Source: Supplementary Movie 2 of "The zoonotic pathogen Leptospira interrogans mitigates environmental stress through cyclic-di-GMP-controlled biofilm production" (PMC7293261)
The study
The authors grow the spiral-shaped bacterium Leptospira interrogans, the agent of leptospirosis, in static culture. They use several kinds of microscopy to describe how its biofilm forms and is organized, and they test what controls biofilm production and what it does for the bacterium.

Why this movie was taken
It is part of the basic description of biofilm formation, following individual biofilm aggregates live. Phase contrast, no stain or fluorescent marker, single panel. Bacteria were seeded at 10^6 per mL in EMJH medium in a glass-bottom dish and kept at 30 °C without shaking; the strain is presumably the wild type (serovar Manilae L495), but the legend does not say. One image every 30 min over 6 h, 20X objective. The legend gives the field as 311 x 311 µm, the methods as 413 x 311 µm, so the scale is unsure. No clock is visible in the frames supplied, and the culture age is not given (filming began 12 h after seeding and ran 9 days). White, red and green arrows were added by the authors to mark aggregates of interest; some images may be repeated.

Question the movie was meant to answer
Do the biofilm aggregates change in shape, size or position over these hours, and if so, how?

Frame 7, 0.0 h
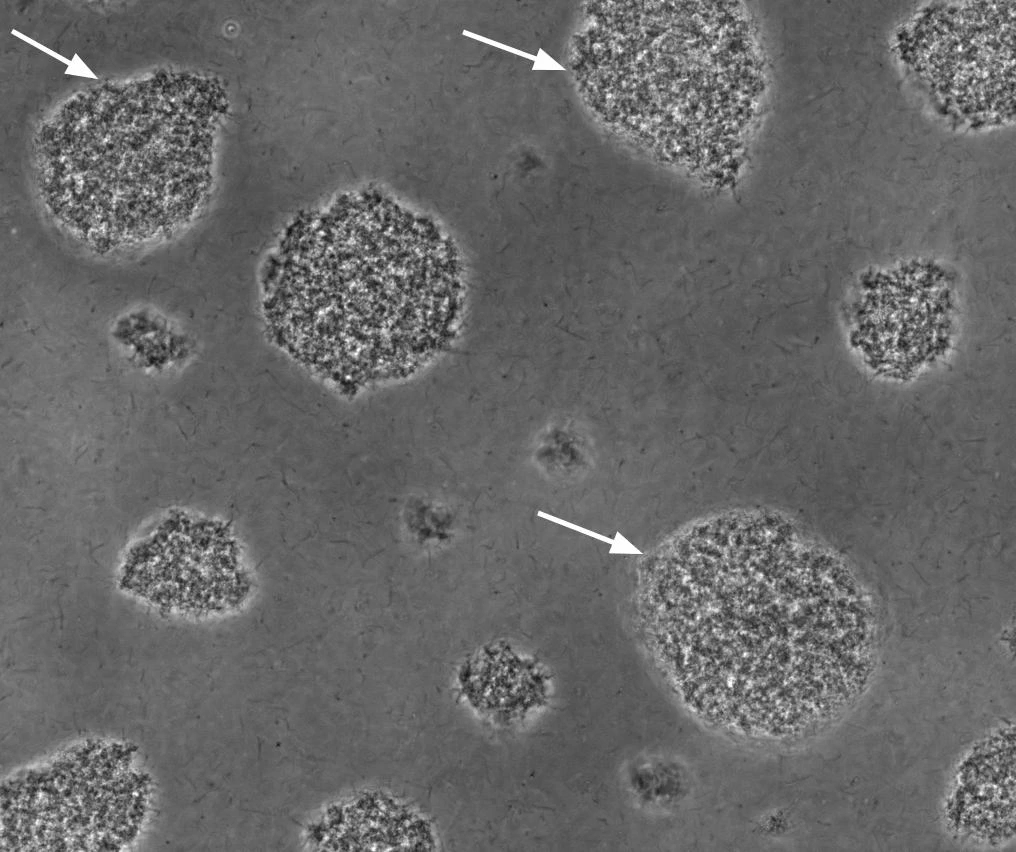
Leptospira interrogans is living here in two forms at once: free cells, and dense multicellular aggregates that make up the biofilm. Each cell is a very thin spiral, driven by two flagella enclosed in its periplasm, which let leptospires swim in liquid and, in other work, crawl on surfaces. In a biofilm the cells are held together by contacts and secreted matrix, which phase contrast does not resolve here.

The culture is already well past first attachment. Rounded or angular aggregates, the largest roughly 75 to 100 µm across depending on the scale, sit among much smaller clusters, while short, fine threads between them are free leptospires available to join or leave. The coarse mottling inside the large aggregates fits tightly packed, overlapping cells. Some edges are jagged or drawn into a corner; the lower arrowed aggregate is rounder, with a hazy rim that may be loosely held cells or biofilm above or below focus. Several small clusters look blurred, so they probably lie at another height.

This species typically divides in well over six hours, so division alone should enlarge aggregates only modestly. Larger or faster changes would point to recruitment, fusion, cell loss or collective movement. A single frame cannot show which is occurring.

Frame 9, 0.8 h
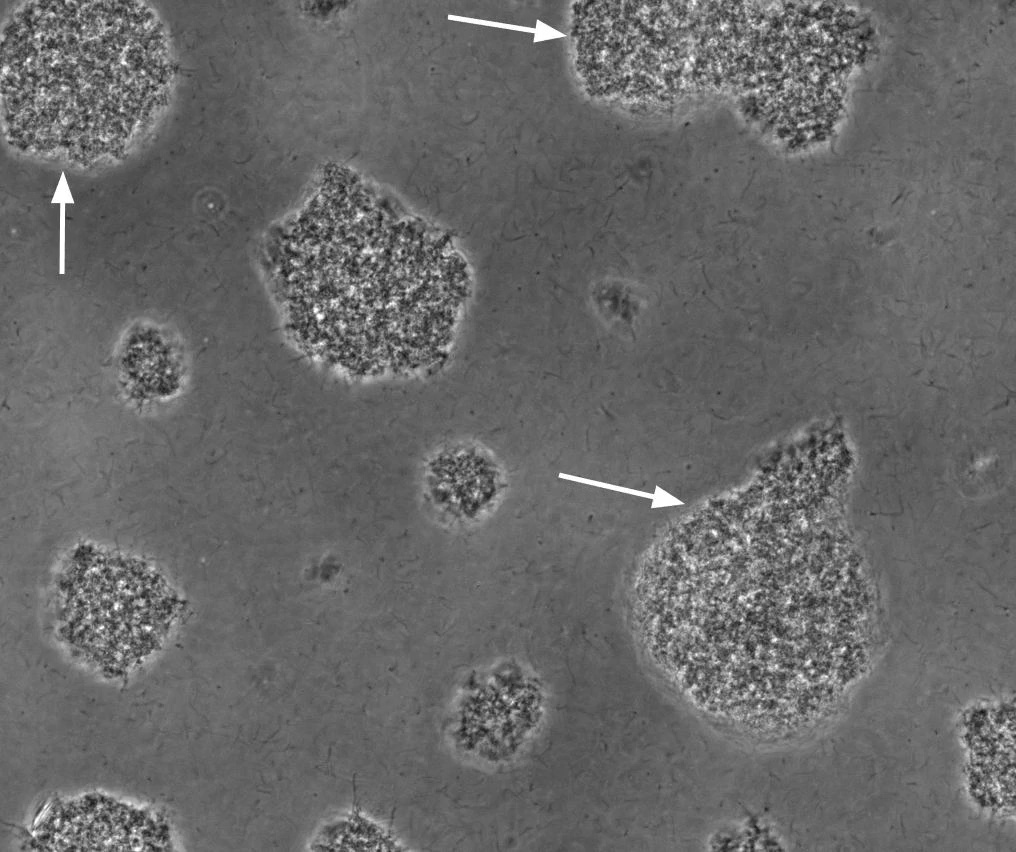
The biofilm is coarsening by fusion. A mid-sized aggregate travels tens of micrometres to the lower arrowed one, lies beside it by 0.4 h, and by 0.8 h is joined to it as a pointed lobe. Above, two large neighbours become one lobed mass with a faint seam. Two small blurred clusters have probably also merged into one denser cluster, though with gaps this long their identities are less sure.

Division cannot explain such abrupt enlargement. Aggregates move in different directions while the central one stays nearly in place, which argues against stage drift or a single uniform current. Collective pushing or pulling by motile cells is plausible, but local convection or settling could contribute.

The central aggregate changes from nearly round to angular with no clear partner, so its cells probably rearrange, or leave and join, locally. The new lobe persists as a bulge, so cell contacts and matrix probably hold the merged masses together but have not yet let them round up.

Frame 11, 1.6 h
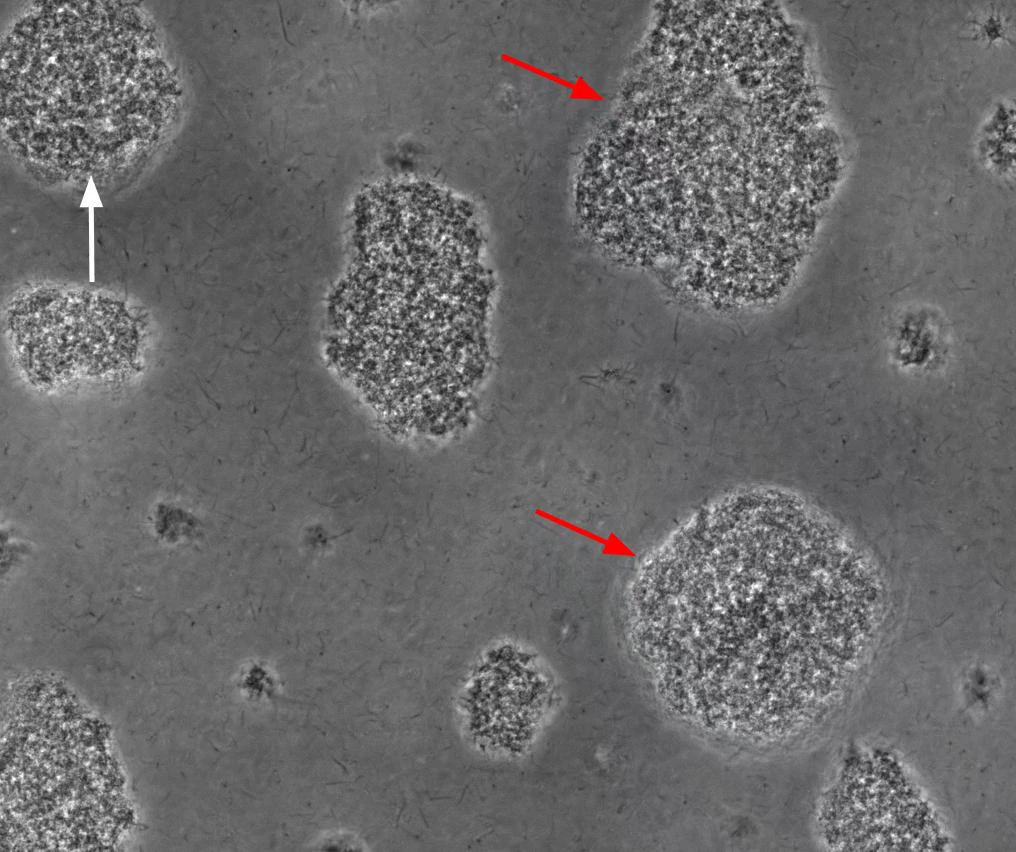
The merged biofilm masses now behave like slow, cohesive fluids: after fusing, they round up. The lower arrowed aggregate has already drawn in its lobe by 1.2 h. It carries a small point on the opposite side instead, so the mass has turned or its cells have pulled out a new corner. It is nearly circular by 1.6 h with no comparable fragment left beside it. Its cells must therefore change neighbours within tens of minutes. Adhesion that favours a compact outline, with flagellar motility loosening the packing, is a plausible cause; some cells may also pile up in depth, which this view cannot measure.

Fusion continues. The central aggregate joins a smaller neighbour through a narrow neck at 1.2 h, and by 1.6 h the two form one elongated mass. Two lobes at the lower left likewise become a single body. The upper mass does not round up. It broadens, and its interior darkens, so it probably spreads into a thinner layer; a notch and small gap suggest its parts are not fully joined, and some of it was previously out of view.

Small clusters also disappear between frames, but whether they were absorbed, dispersed or moved is unclear.

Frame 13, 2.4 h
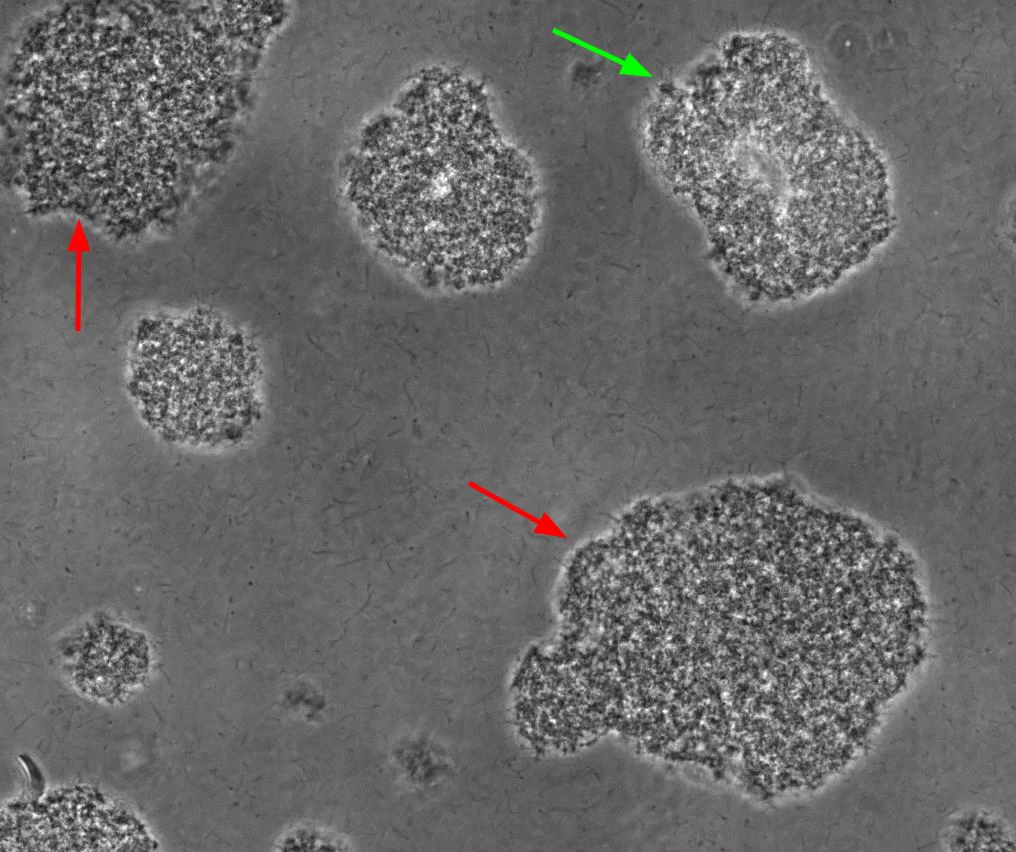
The largest biofilm aggregates spread, and one that had spread earlier now closes around a cavity. The upper arrowed mass is a ring around a cell-poor centre by 2.0 h. By 2.4 h only a narrow slit remains, and its outline has lost nearly a fifth of its area, so the ring's cells probably flow inward or pile up in depth. Fluid trapped during fusion, or cells migrating outward, could have opened the cavity. Hollowing accompanies dispersal in other biofilms, but such rapid refilling argues against simple irreversible emptying.

Meanwhile the lower aggregate, still round, covers about a quarter more area by 2.0 h, then more than half as much again by 2.4 h. A neighbour joins it as a lobe behind a notch, but accounts for only about a third of that second jump. The upper-left mass also widens and gains a lobe. Both lose their hazy rims, darken and become sharp-edged, as expected if their cells flatten onto the glass. The central and solid aggregates do not enlarge, so a focus change across the field is unlikely. Unseen fusion may contribute: a mass near the lower aggregate at 1.6 h is gone by 2.0 h. The central mass shortens and widens, again fitting fluid-like rounding.

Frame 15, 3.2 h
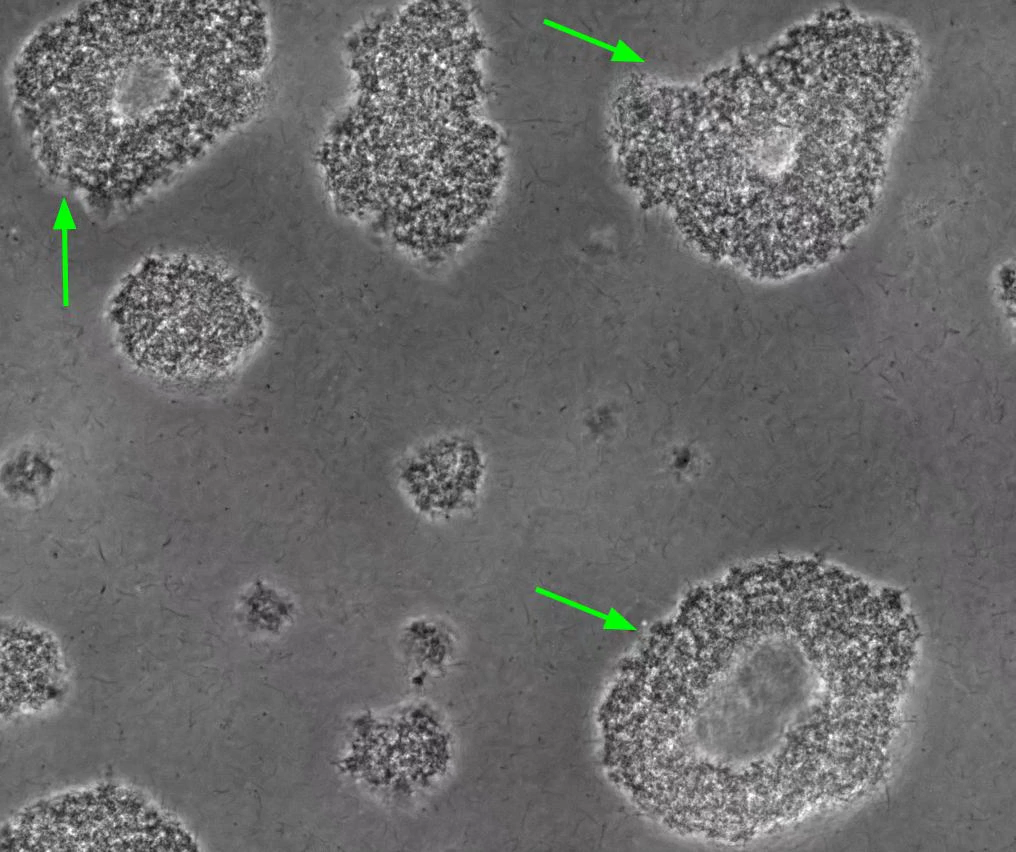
Hollowing now recurs across the biofilm's three largest aggregates, and it comes with contraction. The two masses that spread together by 2.4 h both open within the next frame interval: the lower arrowed mass becomes a ring around a cavity about 45 to 60 µm across, and the upper-left mass opens a smaller one. The lower cavity forms centrally rather than at the lobe's seam, which weakens my trapped-fluid explanation.

As its centre clears, the lower aggregate's outline loses about a fifth of its area, and more than a quarter by 3.2 h, while its wall brightens. Its cells therefore draw together and probably pile up in depth, or some leave, rather than simply shift outward. Tension in a spread, cohesive sheet could tear its thin middle open. Oxygen or nutrient shortage deep inside larger masses could also drive cells out. Smaller aggregates neither spread nor show a clear cavity, which fits both ideas. A faint blurred texture within suggests out-of-focus cells remain.

By 3.2 h the lower cavity narrows as the ring rounds. The upper-right cavity nearly vanishes, then reopens, so refilling is not a lasting end state. The central aggregate first rounds, then joins a partner entering from above.

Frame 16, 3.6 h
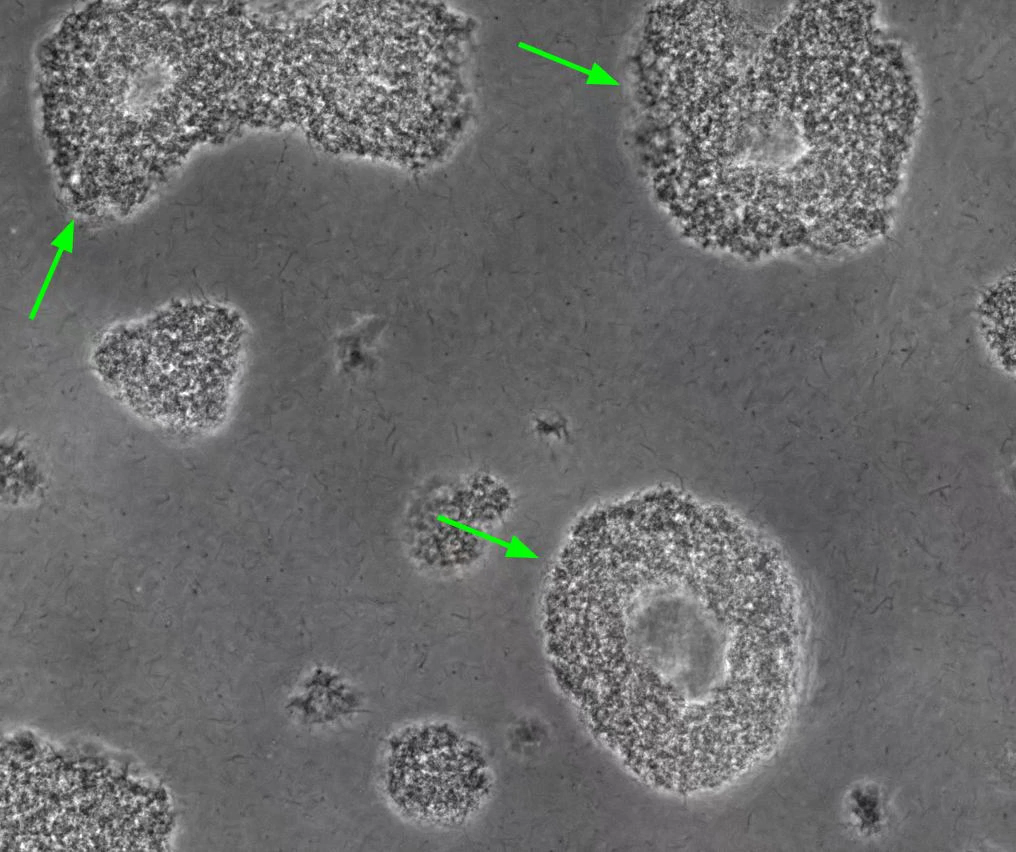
The biofilm keeps consolidating while hollow aggregates move as intact units. The lower arrowed ring shifts roughly 30 to 40 µm and carries its cavity with it, so the cavity belongs to the aggregate rather than to a cleared patch of glass, and the biofilm cannot be firmly anchored there. Contraction continues: the ring's outline loses about another tenth of its area, its cavity narrows, and its wall brightens further. Its long axis also changes direction, which fits continued rearrangement, tilting or cell loss. The hazy rim on its trailing side is probably loosely held or out-of-focus cells.

The central aggregate and the upper-left mass now join through a broad bridge. The upper-left cavity narrows but survives fusion. The central lobe has no clear cavity despite its size, so size alone does not predict hollowing, which weakens a simple oxygen-shortage explanation.

The upper-right mass keeps its cavity and gains a hazy cleft, perhaps where a partner or its own lobes are closing. Nearby, a solid aggregate turns from round to triangular, and smaller clusters probably pair up.

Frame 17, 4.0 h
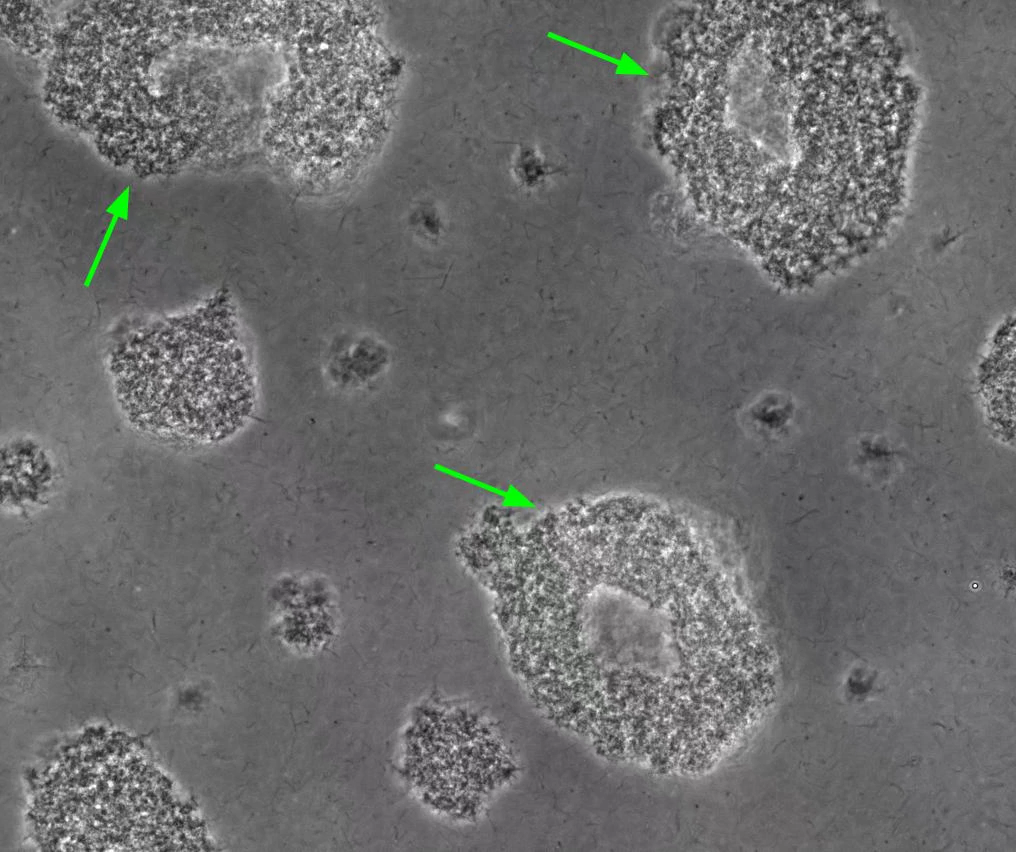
The biofilm remodels by fusing and reopening at once. The lower arrowed ring shifts about 15 to 20 µm toward the neighbouring paired cluster, which is no longer separate; a ragged lobe now on that side is most likely the same cluster being absorbed. The cavity travels with the ring, shrinking a little and becoming angular, so its wall cells are still rearranging. Haze spreads along the trailing edge, perhaps loosely held cells lagging behind.

The joined upper-left mass loses its deep waist and pulls into a compact body, while its cavity becomes much wider. A thin, pale zone runs from it almost to the former waist. The lobes may have closed around that notch, or cells may have left the bridge, so trapped fluid again becomes plausible for this cavity.

The upper-right cavity lengthens as the hazy cleft above it disappears, and the two may have joined. The triangular solid aggregate rounds up but keeps one corner, so rounding is incomplete.

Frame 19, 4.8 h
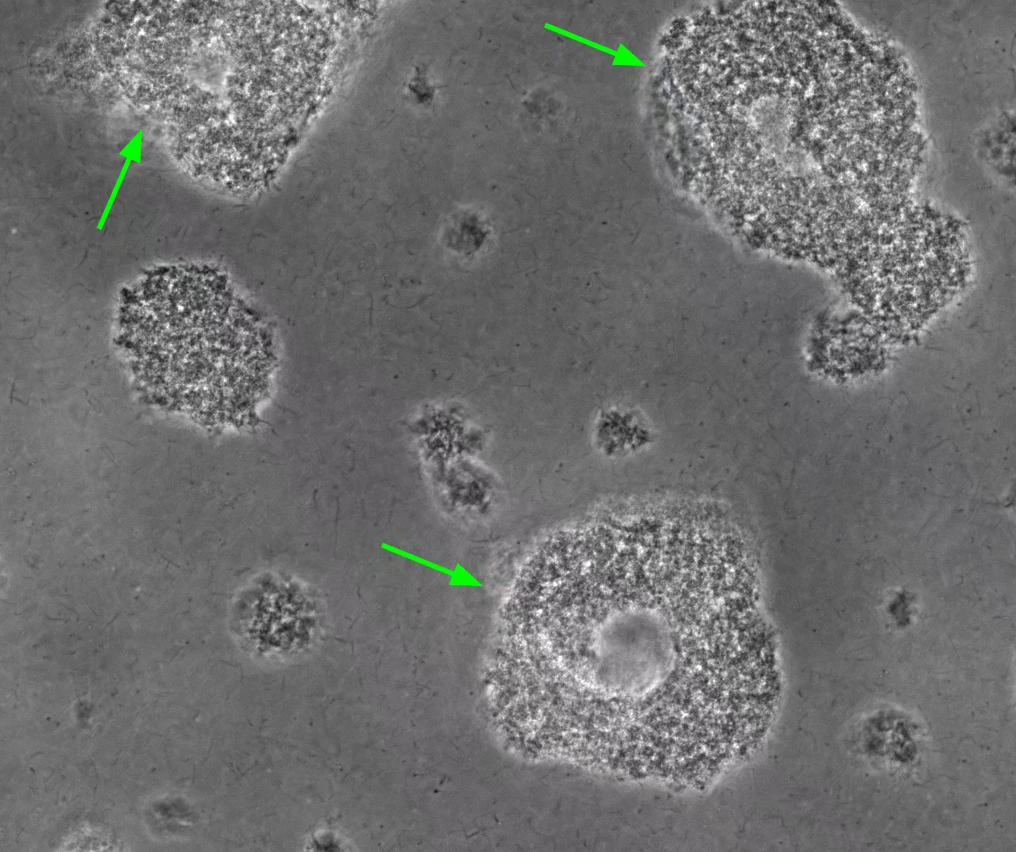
The biofilm absorbs further neighbours, while its cavities follow different fates. By 4.4 h the solid neighbour beside the lower arrowed ring has joined as a blunt lobe, and the older ragged lobe is gone; by 4.8 h the new lobe too has blended into a broader, rounder ring. The cavity survives both fusions with little change in area, going from angular to nearly circular. Its wall therefore probably relaxes like the outer edge, while something still keeps cells from refilling it.

The upper-left mass opens along its thin, pale zone, so at 4.4 h a gap nearly separates its lobes in view; by 4.8 h it is one compact body with a small pale centre. The bridge was evidently weak, but parting was reversible.

The upper-right cavity narrows before a partner, probably the solid aggregate entering from its right, attaches with a small cluster trailing. Fusion therefore did not trigger that narrowing. The separate solid aggregate lengthens into a tapered lobe and covers about a quarter more area by 4.4 h, so it probably took in a small cluster between frames, then rounds at that larger size.

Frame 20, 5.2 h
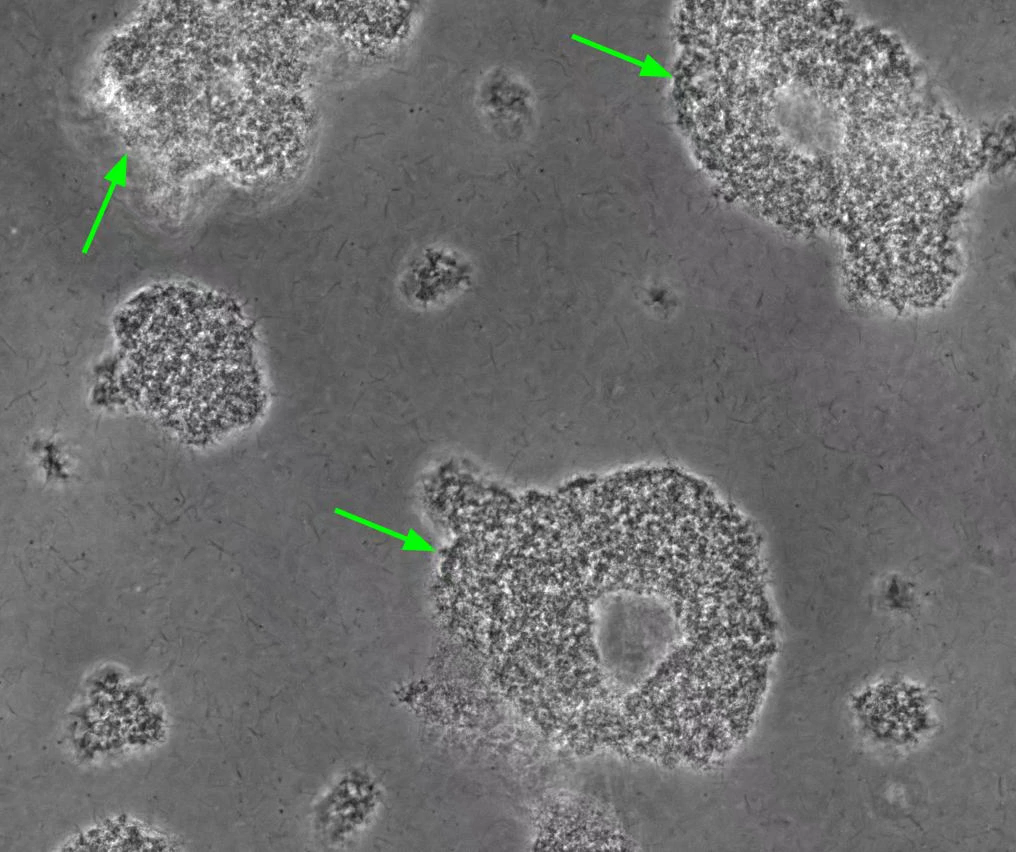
The lower arrowed ring spreads again as it takes in neighbours. Its dense body covers roughly a third more area than at 4.8 h, its upper edge turns from hazy to sharp, and its wall darkens, the same signs as before it first hollowed; its cells probably flatten once more onto the glass. The paired cluster beside it is no longer separate, and a blunt ear now stands on that side, most likely the same cluster being absorbed, but it is too small to explain the whole increase. The cavity survives, turning from nearly circular to teardrop-shaped and slightly larger, so movement of the wall cells probably strains it.

Haze now lies on the opposite flank, where a faint apron reaches toward a diffuse mass entering from below. This could be loosely held cells left behind, an out-of-focus layer, or a partner starting to join.

The upper-right mass draws in its tail and broadens, while its cavity widens and a small cluster touches its side. The upper-left mass gains a lobe and loses its distinct pale centre. Opposite cavity fates in the same medium favour local cell rearrangement over a dish-wide trigger.

